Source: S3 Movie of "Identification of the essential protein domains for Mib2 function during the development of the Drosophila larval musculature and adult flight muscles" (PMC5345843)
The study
The authors examine which parts of Mib2, a muscle-associated E3 ubiquitin ligase, matter for muscle. They use deletion constructs in embryos and new chemically induced alleles, and film muscles in living pupae during metamorphosis.

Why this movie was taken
To follow muscles in a pupa homozygous for mib2[S1456], an allele with a missense mutation in the second RING finger, for comparison with a non-mutagenized control filmed the same way (not shown here). Mhc-tau::GFP labels muscle (grey, single channel). One panel, dorsal view, anterior to the left; confocal Z-stacks (25–32 sections, 7–8 µm steps), acquired every 5 min at 22°C. The printed clock (h:min:s) runs from about -7 h 15 min to 49 h 15 min; zero is the onset of abdominal compaction (about 8 h after puparium formation at 25°C). Scale bar 100 µm. Filled arrowheads, where present, mark thoracic larval muscles used as templates for the dorsal longitudinal flight muscles (DLMs).

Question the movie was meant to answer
What happens to the larval and developing adult muscles, in thorax and abdomen, during metamorphosis in this mutant, and when?

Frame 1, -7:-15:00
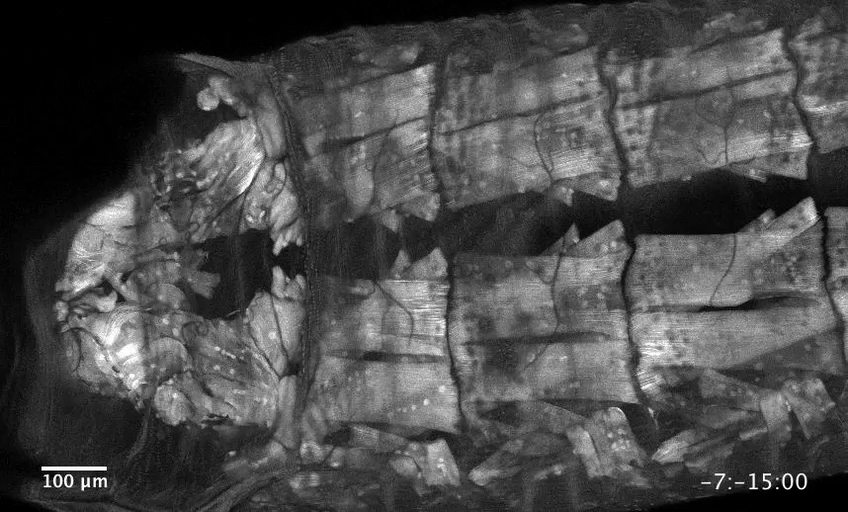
This is the body-wall musculature of a prepupa, in which each larval muscle is one multinucleate fibre anchored to epidermal tendon cells at both ends. In normal metamorphosis, ecdysone pulses trigger breakdown of most larval muscles: early in the head and thorax, later in the abdomen, where some persist temporarily. A few dorsal thoracic fibres are spared as templates; adult myoblasts fuse with them and they split into the DLMs. Mib2 is an E3 ligase needed for muscle integrity in embryos, so the film tests whether damage to its second RING finger disturbs the destruction, survival or remodelling of these muscles.

The abdomen is still in its larval state. Broad dorsal fibres fill each hemisegment, flank a muscle-free midline, and reach the segment borders without obvious detachment or rounding. Fine striations suggest intact sarcomeres; thin dark branches crossing the fibres are probably tracheae. Thoracic and anterior muscles look shorter, crumpled and crowded, which could mean histolysis has begun or simply that the body contracted at puparium formation; one frame cannot separate these. Templates are not yet marked or identifiable. So the mutant has built and attached a substantial larval musculature, and any later failure starts from there.

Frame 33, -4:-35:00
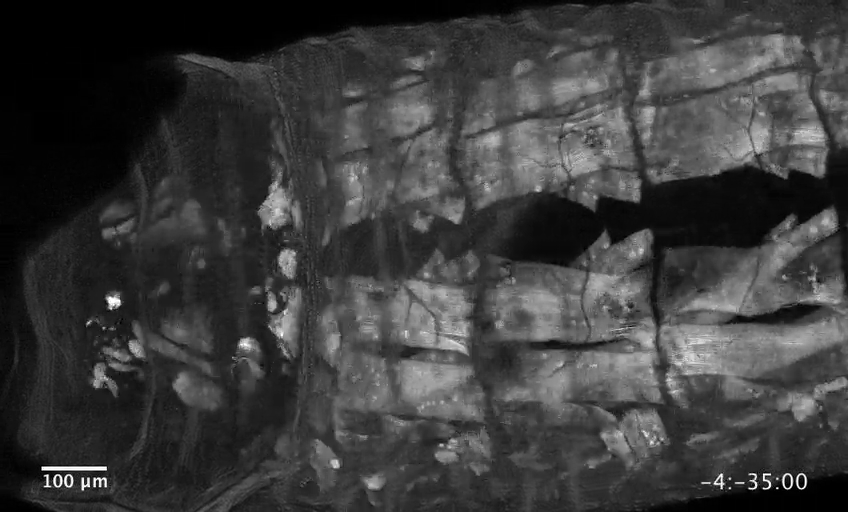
The anterior and thoracic larval muscles are being dismantled while the abdominal set is spared. The crumpled sheet shrinks steadily backward and toward the midline for about an hour and is gone by about -6:15, leaving a band against the abdomen. The control film shows the same retraction, finishing slightly earlier, so this step looks normal in the mutant. A directional withdrawal over an hour suggests that the fibres lost their anterior anchorage and recoiled, although the body also draws away from the puparial case and some tissue may have sunk out of focus.

From about -5:00 the remaining band breaks into separate rounded clumps, as expected of histolysis. In normal pupae, doomed muscles fall apart into membrane-bound sarcolytes that keep their GFP for days (PMC4855724). Once the sheet has gone, deeper elongated thoracic profiles come into view on both sides and could include DLM templates, but their identity is unproven.

Abdominal fibres stay continuous. The set slides backward by about 25-30 µm while the case stays still, mostly around -4:50, so the body is contracting or withdrawing inside the case. The mutant therefore starts histolysis in the normal anterior-first order.

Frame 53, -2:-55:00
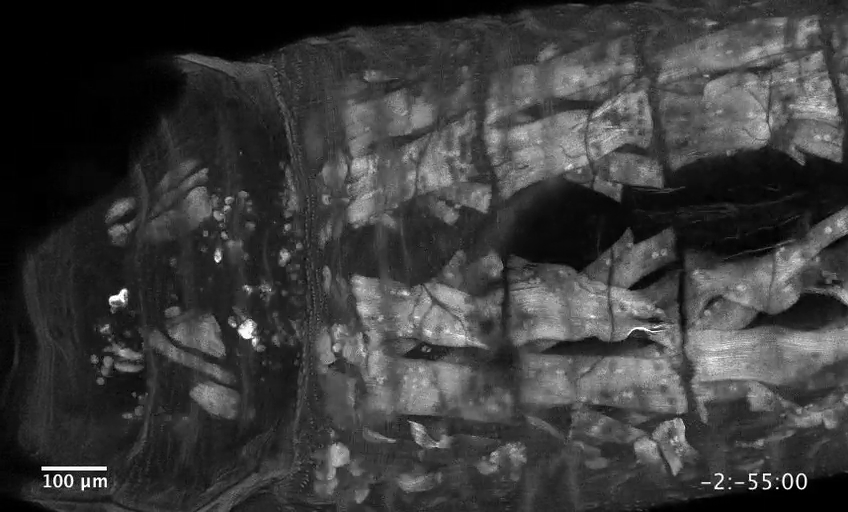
Thoracic histolysis now reaches its fragmentation stage, while a few muscles resist it. The clumps against the abdomen break progressively into small, scattered spheres by -2:55, probably sarcolytes, with haemocyte uptake possible but unlabelled. Amid this debris, elongated fibres on both sides of the thorax keep their shape and come out more sharply. Their paired arrangement and survival strengthen the case that they include DLM templates, so this allele has not abolished selective sparing so far.

The abdominal set is starting to lose integrity locally. Near one segment border, a damaged patch in a dorsal fibre opens into slits, its myofibrils fray, and their remnants gather into a wavy strand as the fibre end narrows. This looks like tearing or failing attachment, but it need not be a mutant defect: in the control film, fibres beside the midline also narrow and clump by about -3:05. In normal pupae the dorsal external oblique muscles nearest the midline are the first abdominal muscles to be destroyed (PMC6030163), so this is probably scheduled histolysis.

Most other abdominal muscles still span their segments. The set moves back by only about 10 µm in the last 20 minutes, which fits small changes in body tension and not mass detachment.

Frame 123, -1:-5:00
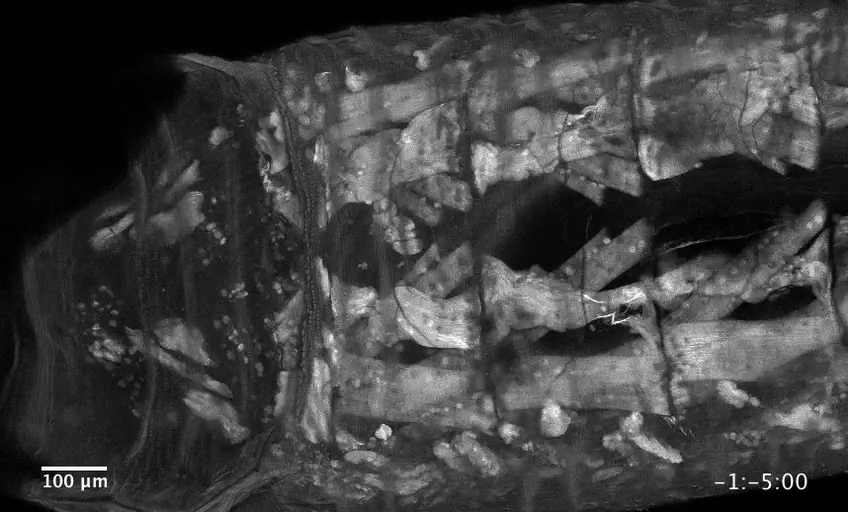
The selective sparing inferred earlier is now supported: the movie marks three DLM templates on each side of the thorax, so this allele still preserves the usual set of three per side. The templates persist to -1:05 but become thinner and ragged-edged. This may be early remodelling, as known templates lose their larval myofibrils before myoblasts fuse with them. Around them, the larger debris clusters disperse into smaller pieces, consistent with continuing clearance.

In the abdomen, failure is spreading to fibres in several segments, on both sides. At -2:00 one fibre's anterior end gathers into a dense knob, then the fibre becomes narrow and lumpy. A more anterior fibre pulls back into a curled stump at its posterior border, and the frayed remnant buckles into a zigzag, suggesting lost tension. Neighbouring oblique and more lateral fibres still span their segments. The control film shows the same knobs, curled stumps and intact neighbours at these times. This is therefore best read as normal histolysis of the external oblique muscles near the midline, which lose their straight outline before head eversion while the deeper internal oblique muscles persist (PMC4855724). It does not show a mutant defect.

In the last 10 minutes the abdominal set lurches forward by about 30 µm, the first large movement before compaction.

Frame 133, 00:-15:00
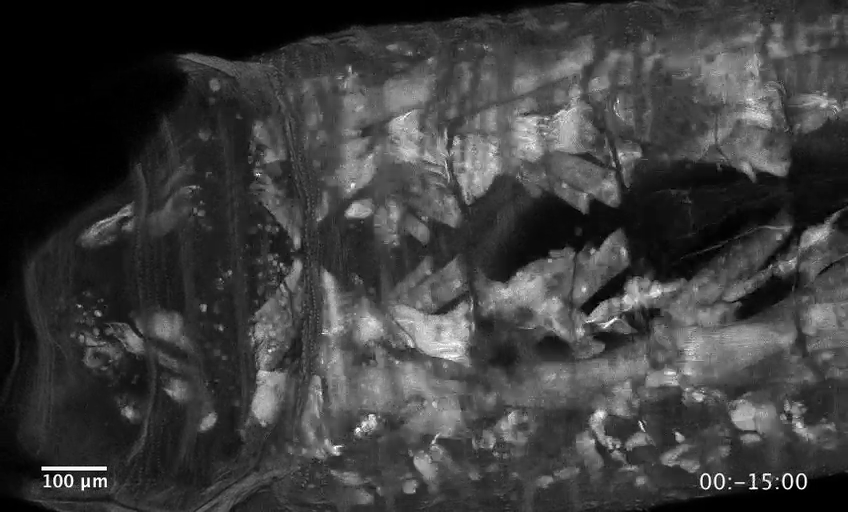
The abdomen is moving and reshaping just before compaction while its doomed dorsal fibres collapse. The muscle set shifts forward by roughly another 20 µm by -0:55 and then changes position little, and muscle at the thorax-abdomen boundary bulges forward unsteadily. This precedes clock zero, so it may be preparatory contraction; the intact, still striated dorsolateral fibres could supply the force.

The fibre already failing next to them keeps breaking down. Its frayed myofibrils stay slack and bent, its body becomes a lumpy strand, and its posterior end balls up, then thins to a narrow cord. Across the midline, fibres crumple and retract, and lateral muscle breaks into more clumps, while neighbouring oblique fibres remain. The control film looks much the same just before zero, so this is mainly programmed histolysis, although contraction may strain the weakened fibres further.

The templates are still present on both sides of the thorax. Some look shorter or fainter, but they are carried along by the moving body and cross the focus, so this is not evidence that they are dying.

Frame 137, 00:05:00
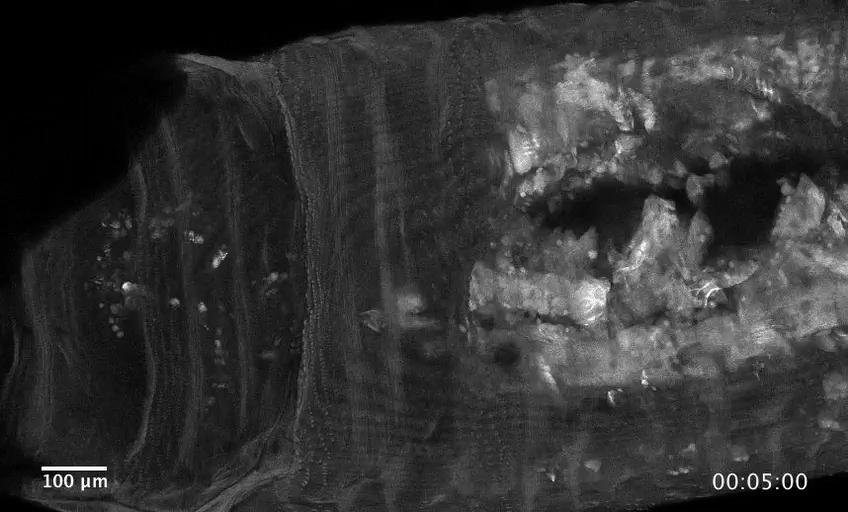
The pupa now compacts its abdomen: between -0:05 and 0:05 the body contents withdraw sharply backward by about 200 µm, and the front edge of the visible muscle by 200-300 µm, whereas the fibres had moved little in the preceding 10 minutes. In normal pupae the same backward, compressing lurch marks the start of head eversion, when the body takes on its head, thorax and abdomen (PMC4855724), and the control film compacts at the same clock time. The ridge at the thorax-abdomen boundary stays put, so it is probably puparial case, now separated from the soft body. Such speed points to muscle contraction and pressure. The persistent internal oblique muscles normally shorten to about half their length at this event (PMC4785973), so they probably supply some of the force here too, and enough of them still work in this mutant.

The contraction leaves the dorsal muscle crowded and buckled. One short, broad fibre has a dense, folded posterior end, and rounded pieces fringe the midline gap, as expected when compaction shatters muscle already undergoing histolysis.

Scattered spheres remain ahead of the ridge. Most templates cannot be recognised, but a blurred body just behind the ridge on one side is probably one of them, carried backward with the thorax.

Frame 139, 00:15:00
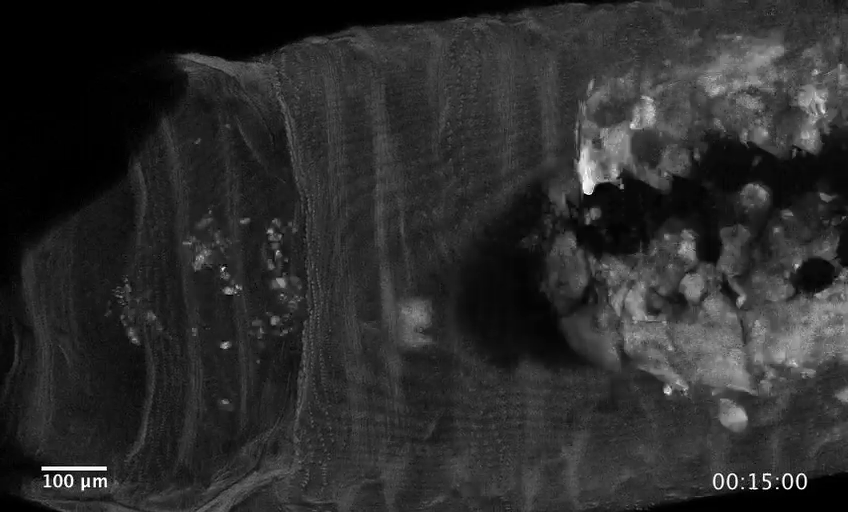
The abdomen is still compacting: its leading muscle edge moves back by roughly another 115-140 µm in 10 minutes, while the ridges and bristle-like rows of the case stay fixed. This supports the earlier view that the case has separated from the soft body. A dark area ahead of one side of the abdominal muscle is where the imaged stack now starts beneath the curved case, so its autofluorescent wall drops out; it is not a gap or cavity in the body. Spheres ahead of the ridge redistribute, so they are free debris or cells carried by moving body contents.

The dorsal muscle becomes more disorganised. The folded broad fibre and the neighbouring oblique one are no longer recognisable, replaced by rounded lumps along the midline gap, while broader sheets persist laterally. In normal pupae the external oblique muscles nearest the midline are already shattered when these vigorous contractions settle (PMC4855724), so the lumps are probably their fragments; motion during the stack also distorts some outlines.

The blurred body behind the ridge has moved back a little and brightened, as expected of a template travelling with the thorax, while the opposite group is not yet visible.

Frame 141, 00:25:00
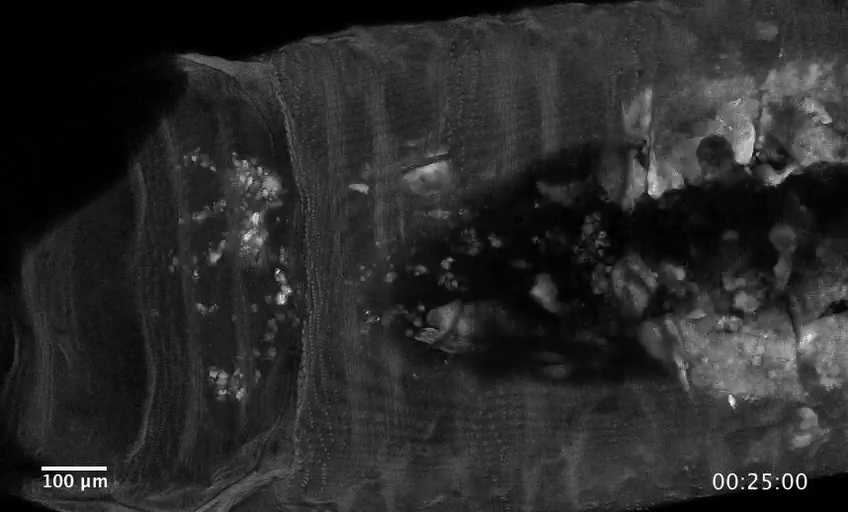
The abdomen is still compacting, but somewhat more slowly: its front edge moves back about another 100 µm, compared with 115-140 µm in the previous 10 minutes. The lateral sheets hold together and still meet at sharp segment borders, so the remaining fibres are probably attached there.

Toward the midline, the muscle-poor gap widens. Rounded lumps disperse, dim or move out of focus, leaving isolated remnants such as a club-shaped strand at a segment border; shattering of the doomed external oblique muscles and contraction could both contribute.

The thorax now lies in the space the abdomen has vacated. Two larger bodies, one per side behind the ridge, are elongated, and one shows lengthwise lines, so they are probably the DLM templates, displaced backward with the thorax; the control film shows its templates making the same journey. Small spheres appear among them and also ahead of the ridge, where the newly everted head probably lies. They shift between frames, fitting sarcolytes or blood cells carried in moving haemolymph. The dark area around them is only the region where the case roof is excluded from the imaged depth.

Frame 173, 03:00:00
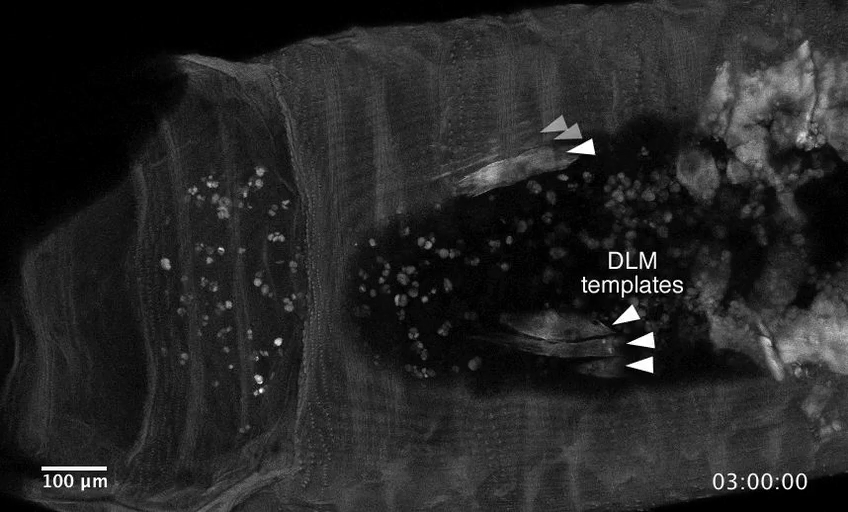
The DLM templates have survived compaction, so this allele still spares them from histolysis. The two larger bodies between the ridge and the abdomen were templates: by 0:45 they have moved backward with the body and show elongated profiles, which then stay nearly in place. At 3:00, three are marked on one side; on the other, one is clear and two carry grey markers, probably because they are faint or out of focus. Their earlier fading was therefore not death. None has visibly split yet.

Abdominal compaction ends quickly. The muscle edge retreats roughly another 60-100 µm in the 10 minutes after 0:25, slows sharply by 0:45 and stops by about 1:15. In total it has moved back by some 600 µm. The lateral sheets remain, but their medial edges break into lumps.

Clumped debris resolves into separate, similarly sized spheres, both ahead of the ridge and throughout the thorax, and a dense cluster at the abdominal front loosens after 1:25. Their scatter fits free transport in haemolymph. Histolysing muscle normally breaks into sarcolytes that retain tau-GFP for days (PMC4855724), so many are probably sarcolytes, either free or inside haemocytes, which are not labelled here.

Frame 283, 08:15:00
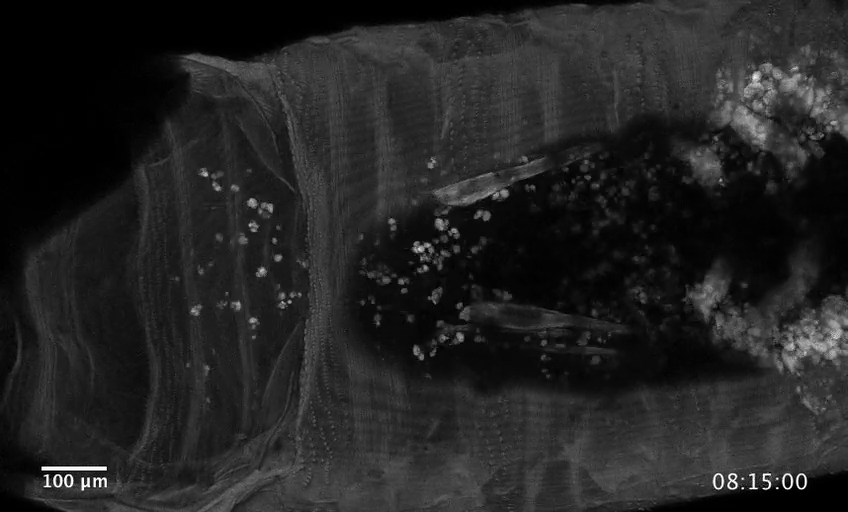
The lateral external oblique muscles of the abdomen are now breaking into sarcolytes. The smooth lateral sheets turn granular between 3:45 and 5:05 on one side and only after 6:45 on the other, ending as packed spheres about 20 µm across. The control film shows the same granular breakup by 8:25, and normal lateral external oblique muscles histolyse about 5-10 h after head eversion (PMC4855724), so this second wave of muscle death runs on time in the mutant. Fat-body cells also become free around this stage, so a few of the spheres could be autofluorescent fat cells. The spheres keep redistributing through the thorax, fitting haemolymph flow. Smoother, oblique pieces stay among them and are probably the deeper muscles meant to persist.

The DLM templates survive but remodel. The clearest one on the first side lengthens from about 155 to 210 µm, while the opposite group narrows into one main spindle with a fainter strand beside it; control templates also become long, thin spindles at this time. Their Mhc-tau::GFP signal dims, probably because larval myofibrils are dismantled, though greater depth could contribute. Elongated fibres persist, but splitting and myoblast fusion cannot be established here.

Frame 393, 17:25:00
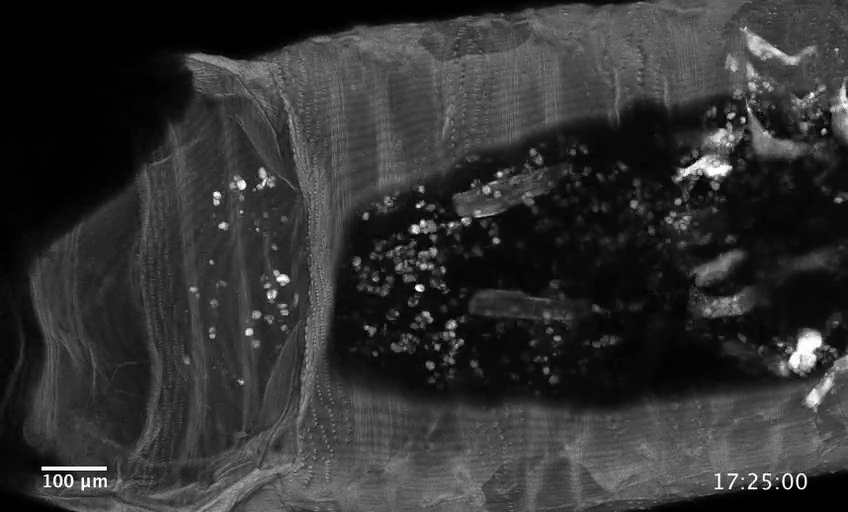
The abdominal muscles meant to persist now emerge as the debris of the doomed set disperses, and in this mutant they look collapsed. As the packed sarcolytes clear, mostly by 12:45, dense Mhc-tau::GFP-positive pieces appear beneath them, as expected because the persistent internal oblique muscles lie deeper than the doomed external ones (PMC4855724). In the control film these muscles thin into long strands that stay anchored at their ends and joined to one another at the segment borders. Here most are short or lumpy. One piece stays tapered, as if still anchored at its tip, while on the opposite side an elongated piece gathers into rounded masses after 14:25, suggesting lost attachment and recoil. The difference from the control makes a mutant attachment failure likely.

The DLM templates do not deteriorate in this interval. They look thin and ragged at 11:25 only because the stack had drifted shallow; when it is set deeper at about 12:30 they are again continuous spindles about 220 µm long. From there they shorten and broaden to about 160 µm by 17:25, the beginning of the compaction that control DLMs also undergo. Faint lengthwise lines on one side could mark split fibres, though splitting is not resolved.

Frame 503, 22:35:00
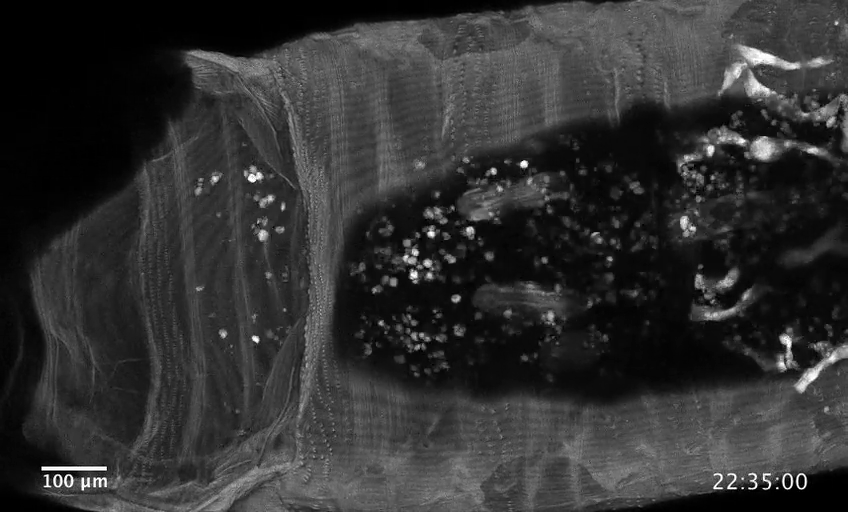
The persistent abdominal muscles are eroding and losing anchorage. The tapered piece, still pointed at 18:05, broadens as its drawn-out tip gives way, and by about 20:00-21:00 it has become a rounded knob with a thin tail, as expected when an attachment fails and the fibre recoils. Near the midline, two broad pieces wear down to thin, curved strands, while the large rounded masses on one side break up and shrink. Cell-sized spheres gather against several of these remnants, so haemocytes may be engulfing them, though sarcolytes look similar. In the control film the same muscles remain long strands stretched between segment borders at this time, so both the rounding and the wasting are probably mutant effects. A faint fibrous band appears along the midline, where the control shows the heart.

The DLM groups marked at 18:00, one per side, persist and stay about 165-180 µm long, compared with about 145 µm in the control at 22:25. Their lengthwise lines become clearer on both sides, strengthening the case for splitting into parallel fibres. Lateral to the DLMs on one side, a new, dim, broad body appears from about 20:30 and is distinct by 22:35. It arises where no template lay, so it is probably a dorsoventral flight muscle (DVM) forming anew.

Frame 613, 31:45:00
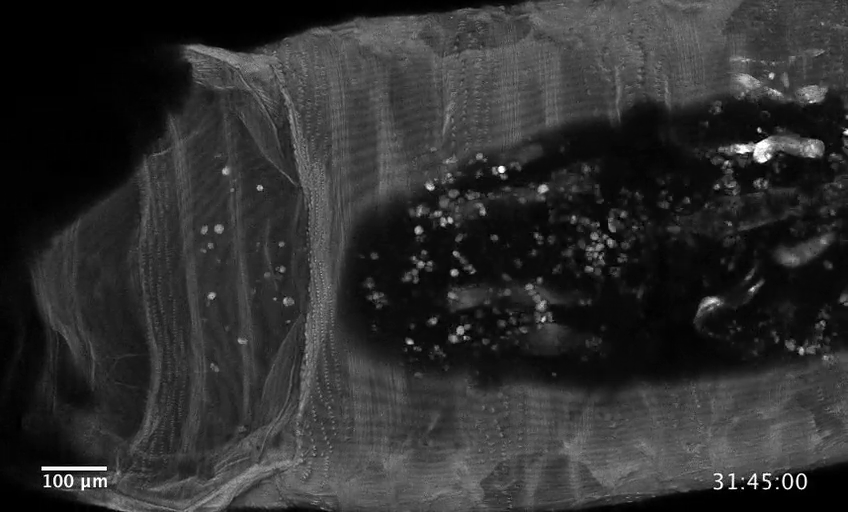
The DLMs fail to compact fully, re-extend, and then begin to break down. They are shortest, about 145-150 µm, between 24:15 and 26:05, whereas control DLMs shrink to dense blocks of about 100 µm at this time. Like normal DLMs they then lengthen, reaching about 195 µm by 30:45 with lengthwise lines still visible. One group is lost between 30:55 and 31:15, and at 31:45 the other is blurring and gathering into a rounded mass. A small focus change accompanies the first loss, but spheres and the neighbouring DVM-like body stay visible, so sinking alone does not explain it. In another mutant, yki-RNAi DLMs likewise fail to shorten and disintegrate during stretching (PMC4785973), so incompletely compacted DLMs may not bear the tension of re-extension.

Abdominal remnants follow two courses. Lateral fibres shrink to fragments, one gone by about 28:45, and the curved midline strands become a small forked remnant. The knobbed piece instead thickens into a smooth, blunt-ended rod by 27:05, while a fibre across the midline becomes shorter and sharper. Control muscles stay thin and anchored, so these are probably persistent muscles that lost their attachments. Loose spheres gather near the midline of the posterior thorax, and no new adult abdominal fibres are recognisable.

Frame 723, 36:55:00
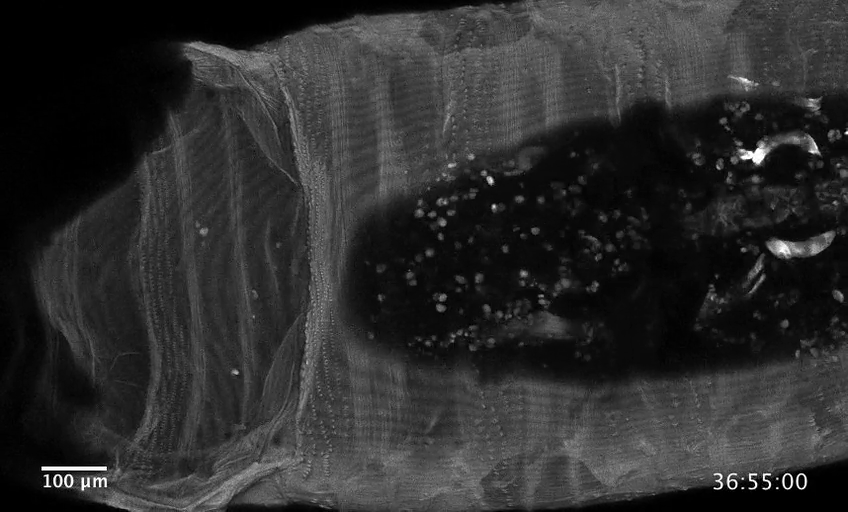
The DLMs break down on both sides while the DVMs and heart persist. By 32:05-32:45 the last lengthwise body has rounded into a blurred lump with a separate granular tail. The opposite group is reduced to rounded masses by 33:25. At 35:05 one large lump remains on one side and scattered granules on the other, and by 36:55 neither is recognisable as muscle. Asterisks at 35:00 mark these positions, where the control film at the same time labels DLMs. The DVMs are labelled on both sides, and the clearer one stays in place throughout, so general sinking or loss of focus cannot account for the disappearance. DVMs form without larval templates by fusion to founder myoblasts (PMC3759402), so template-derived muscle seems more vulnerable in this mutant. My earlier view of continuing DLM development was too optimistic.

The midline band is labelled heart, confirming the dorsal-vessel idea; its anterior fibres sharpen, perhaps through remodelling or a depth change. In the abdomen, the forked remnant loses its knob, while the rod bends into an arch and its opposite becomes a crescent, so persistence does not mean stable shape. The sphere cluster disperses.

